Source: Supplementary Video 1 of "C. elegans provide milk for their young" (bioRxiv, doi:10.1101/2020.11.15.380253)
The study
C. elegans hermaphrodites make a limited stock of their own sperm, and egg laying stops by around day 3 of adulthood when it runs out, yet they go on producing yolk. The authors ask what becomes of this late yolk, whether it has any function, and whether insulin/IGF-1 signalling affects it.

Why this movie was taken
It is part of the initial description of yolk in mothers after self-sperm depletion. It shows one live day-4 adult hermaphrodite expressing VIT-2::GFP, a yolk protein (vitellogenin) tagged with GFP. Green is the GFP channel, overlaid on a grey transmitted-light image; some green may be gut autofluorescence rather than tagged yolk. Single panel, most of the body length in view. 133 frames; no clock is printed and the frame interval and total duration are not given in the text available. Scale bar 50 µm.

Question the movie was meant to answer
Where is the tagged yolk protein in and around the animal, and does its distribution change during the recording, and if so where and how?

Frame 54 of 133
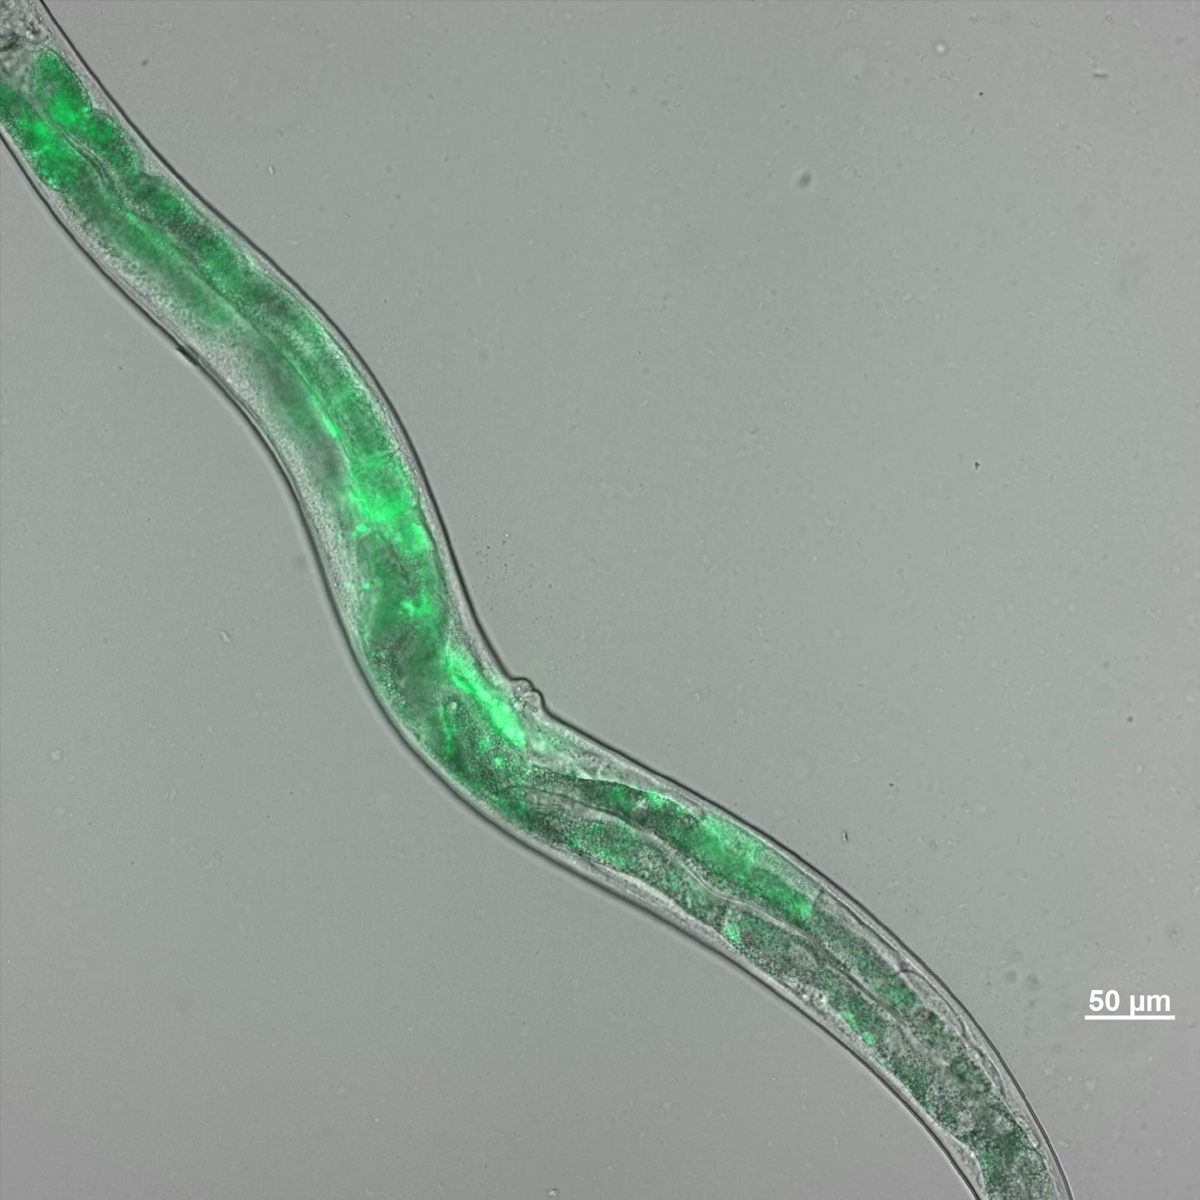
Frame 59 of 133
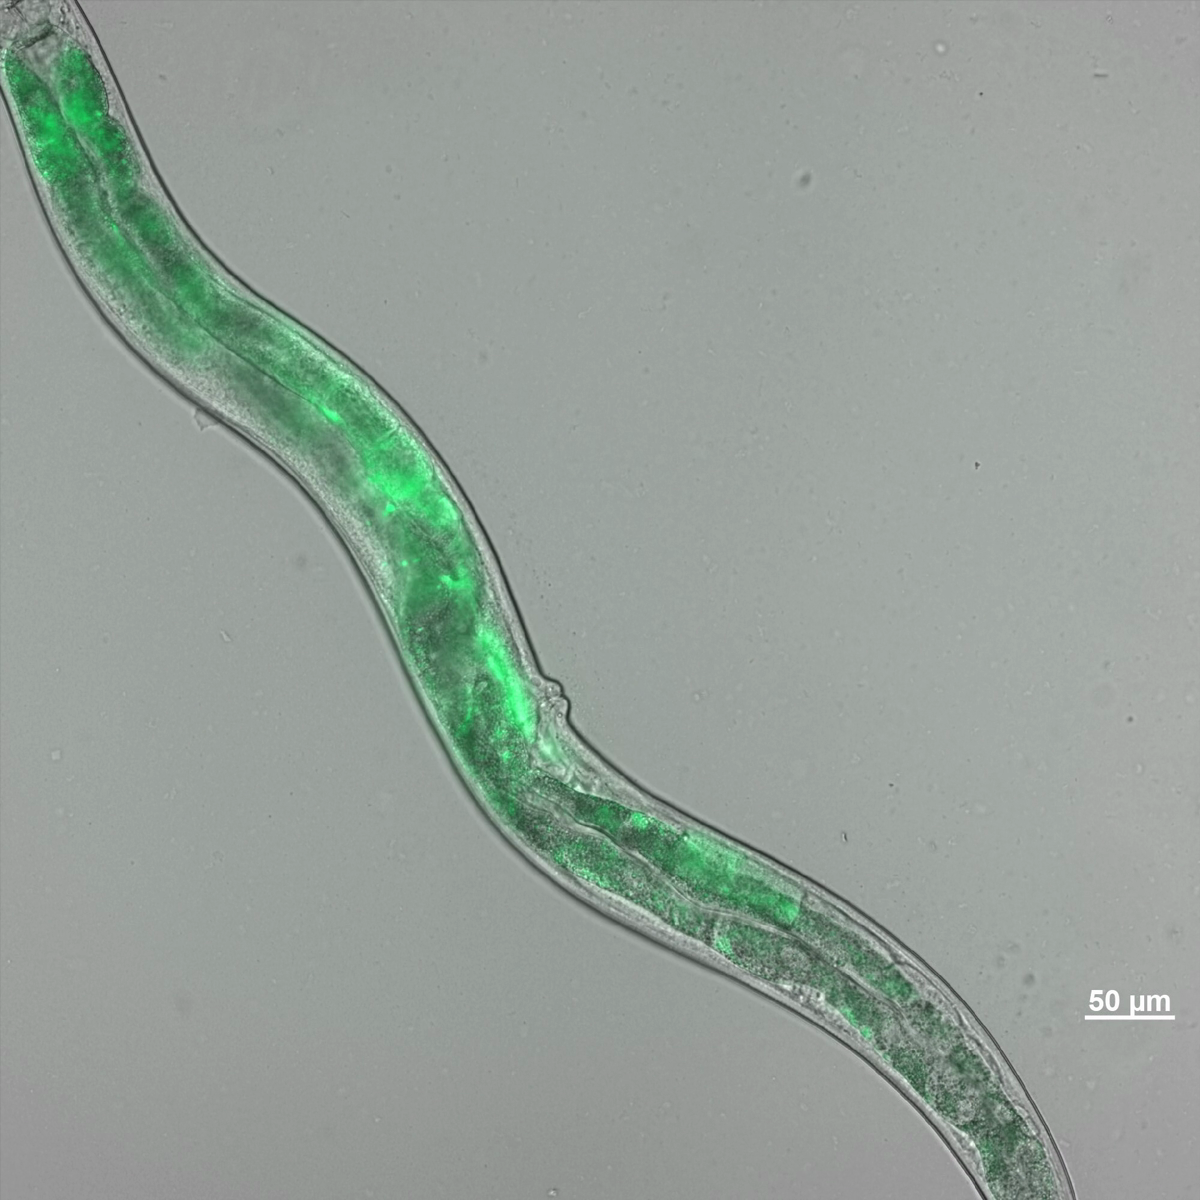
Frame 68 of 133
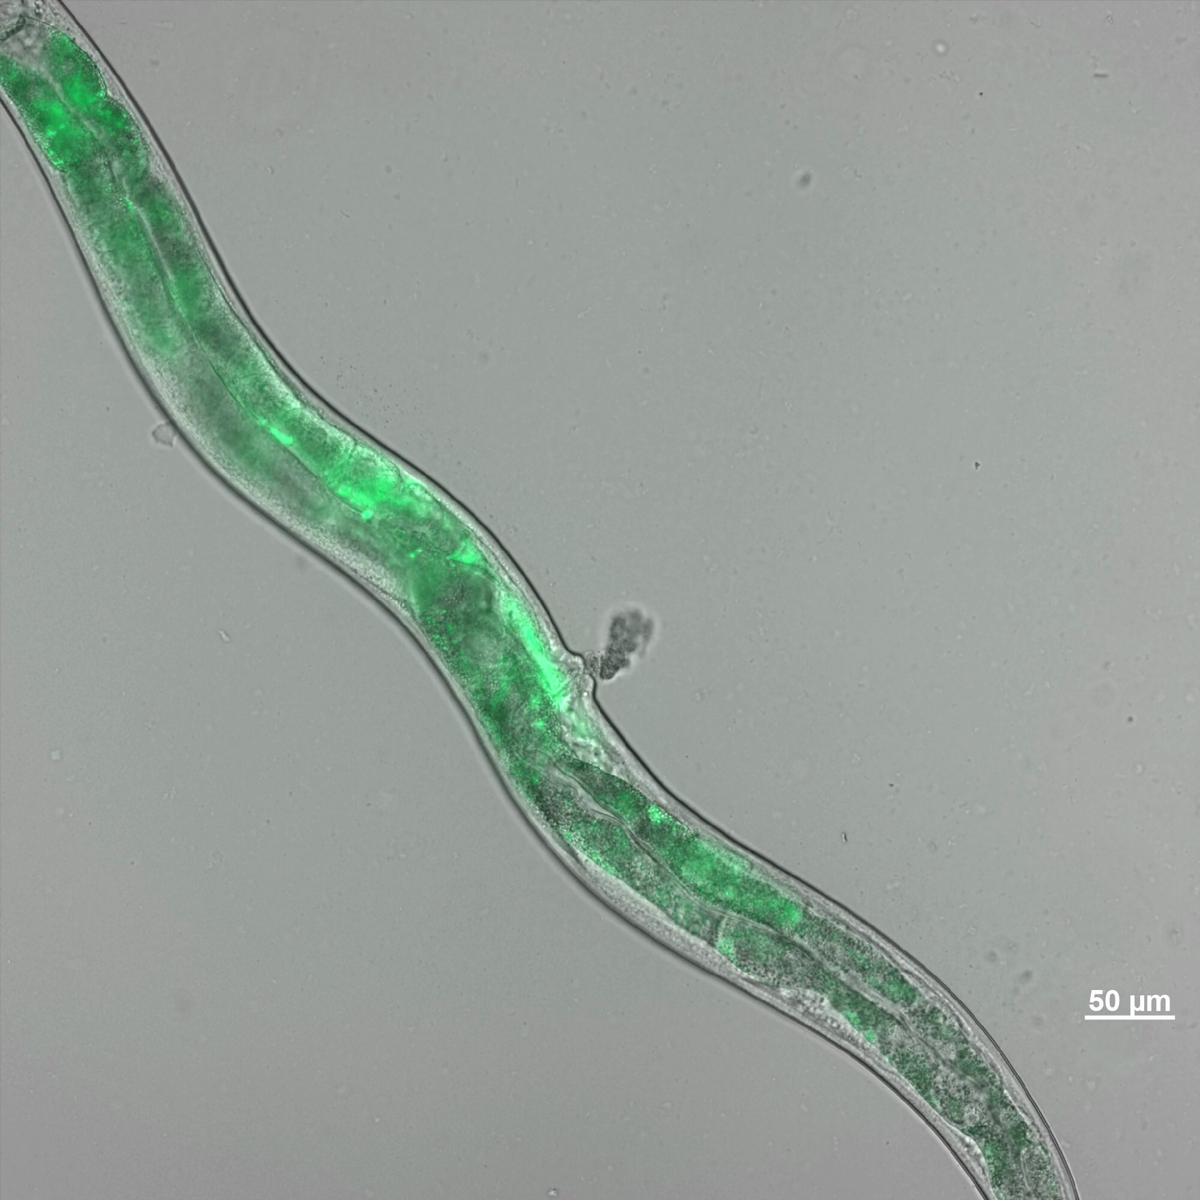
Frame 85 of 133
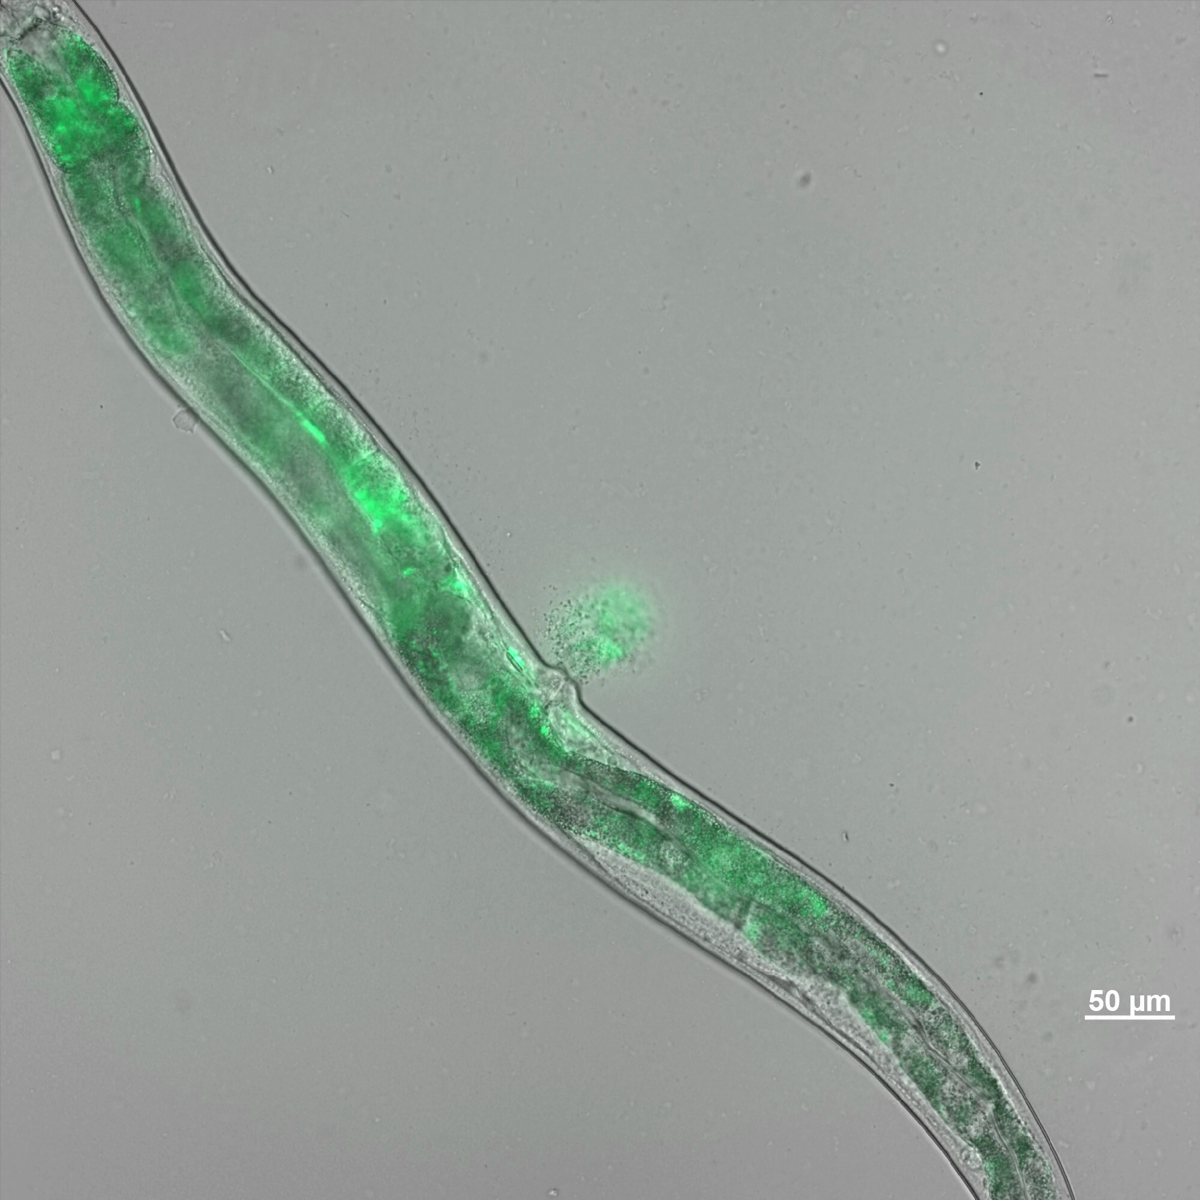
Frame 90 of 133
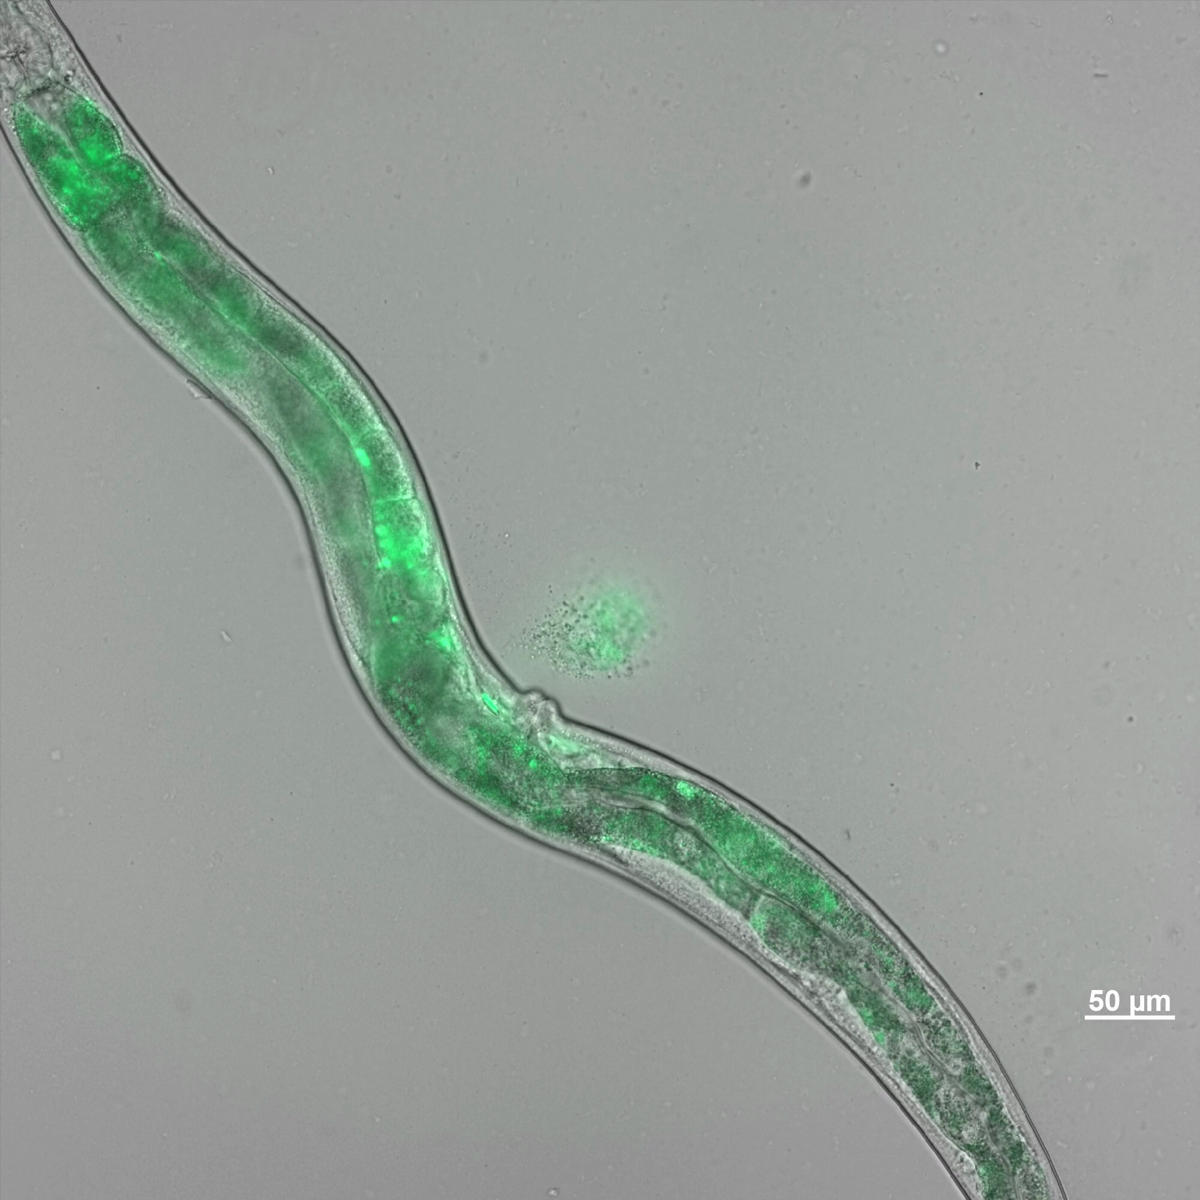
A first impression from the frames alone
A sperm-depleted mother ejects free, shell-less yolk protein in bulk through the vulva, nearly emptying one internal pool. Frames: the VIT-2::GFP pool is intact at 65. A plume is joined to the lips by a neck at 68. By 72 the plume is labelled and the pool is a small remnant, and after a second bulk ejection at 82-83 only a sliver is left. No egg, shell or oocyte outline is visible in the plume. Established knowledge: yolk normally leaves the mother inside fertilised eggs. Inference: the egg-laying outlet is reused to release surplus yolk, which could provision larvae or simply dispose of waste. The matched internal loss and external gain argue against gut contents, which leave by the anus.

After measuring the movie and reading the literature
Worm mother squirts free yolk from her vulva
One sperm-depleted worm mother expels most of a glowing pool of yolk through her egg-laying opening in two large spurts, which is the "yolk venting" that the source paper already reports from this same movie.

Three tests that the claim would need cannot be run: repetition in another movie (there is none), a z-stack placing the pool in the uterus, and an animal without tagged yolk. What follows concerns one animal.

Day-4 hermaphrodites have used up their own sperm yet still make yolk. The first reader reported that this mother ejects a pool of tagged yolk through the vulva. The pixels agree. A bright strip lies just inside the vulva from frame 1. Between frames 67 and 69 it loses about 68% of its signal (37-78% depending on threshold), while ordinary two-frame changes before that are within 9% and green elsewhere in the body falls by at most 5%. A box just outside the vulva rises from 8 to 229 units. A second ejection at frames 81-84 raises the outside signal from 206 to 310. The material is granular, joined to the lips as it leaves, and shows no shell or oocyte outline.

Some measurements are weaker than the first reading suggests. The second pool loss (57%) barely exceeds the largest unrelated drop in the movie (56%), and a threshold-free measure hardly moves there. Two earlier small puffs leave the pool unchanged. "Nearly emptying" depends on threshold: net loss is 42-95%. Saturation and compression rule out a true mass balance.

The timing also needs correcting. In 2 of 2 bulk bursts dark material appears one frame before its green, so the plume at frame 68 only looks unlabelled, and green arrives at 69 rather than 72. A general motion test did not confirm this lag.

Venting of free yolk through the vulva is the best explanation. Exit at the vulva and loss from the vulva-side pool are seen. Uterine origin, muscle drive and function are not tested by this movie. The paper supplies confocal uterine yolk and larval growth assays with vit RNAi. Rupture of the body cavity is the rival to beat; the brief, self-limited outflow argues against it. The coverslip may have contributed.

None of this is new. The movie is the paper's own illustration: its legend describes the pool, small bursts, a large burst and depletion, the text states the claim, Fig. 1c prints the before-and-after pair, and Extended Data Fig. 1f a channel-separated series. The published version repeats it and a later paper extends venting to other Caenorhabditis hermaphrodites. The only difference from the legend is two bulk pulses where it says one. The finding is real, correctly interpreted, and already the source's headline.

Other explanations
1. Body-cavity yolk escaping by rupture or vulval defect, about 3%. For: day-4 animals also carry bright yolk outside the outlined uterine wall. Against: outflow is brief and stops, no tissue is extruded, the animal keeps moving. The deciding test, a z-stack with a uterine marker, cannot be run here.
2. Contents of a broken unfertilised oocyte rather than free yolk, about 2% as the main source. For: granular plume; oocytes carry VIT-2::GFP and are often vented with yolk. Against: the source pool is a smooth strip without a cell outline and no oocyte outline appears outside.
3. Gut contents or autofluorescence, under 1%. Against: exit at the vulva; the vulva-side pool falls while green elsewhere changes only -1% to -5% at burst 1. The deciding control, an animal without tagged VIT-2, is not available.
4. Focus, drift or display artefact, under 1% for the ejection itself. Against: dark material appears in transmitted light at 68 and 82, before its green. The unlabelled look at 68 is a channel-order effect.
5. Coverslip pressure may contribute to this filmed event (untested), but free yolk patches also occur on culture plates.

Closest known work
Nearest: the source preprint 10.1101/2020.11.15.380253 (opened), same movie and same claim. Left as new: nothing beyond the two-pulse detail.
PMC8492707, Nat Commun 2021, its published version (opened at passages): same venting in brief bursts, Fig. 1c, Supplementary Movie 1.
PMC10359416, Nat Commun 2023 (opened at passages): venting in hermaphrodites but not females of three Caenorhabditis species pairs; the passages read give yolk amounts, not a single burst.
PMC4676719, PLoS Genet 2015 (opened at passages): egg laying clears uterine proteins in young worms, and they persist in old or vulvaless worms. Same outlet, but not free yolk.
PMC9649609, Aging Cell 2022 (opened at passages): immuno-EM of yolk in ageing tissues; cites the 2021 paper for venting.

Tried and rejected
Motion-based test for a green lag: no clear peak, so it does not support the lag; the lag rests on the two bulk bursts. Whole-image green as a mass balance: rejected for saturation and background steps. Pool dips at the two small puffs: seen in a check, not reproduced in a check, withdrawn. External signal at frames 55-60: mask error. Uterine refilling after 104: the pool measure rises 93% from 103 to 106, but far-body green rises 23% too and focus and pose change. Plume fading from 342 to 70: confounded by spreading, focus and bleaching. Other search hits were judged by abstract only.

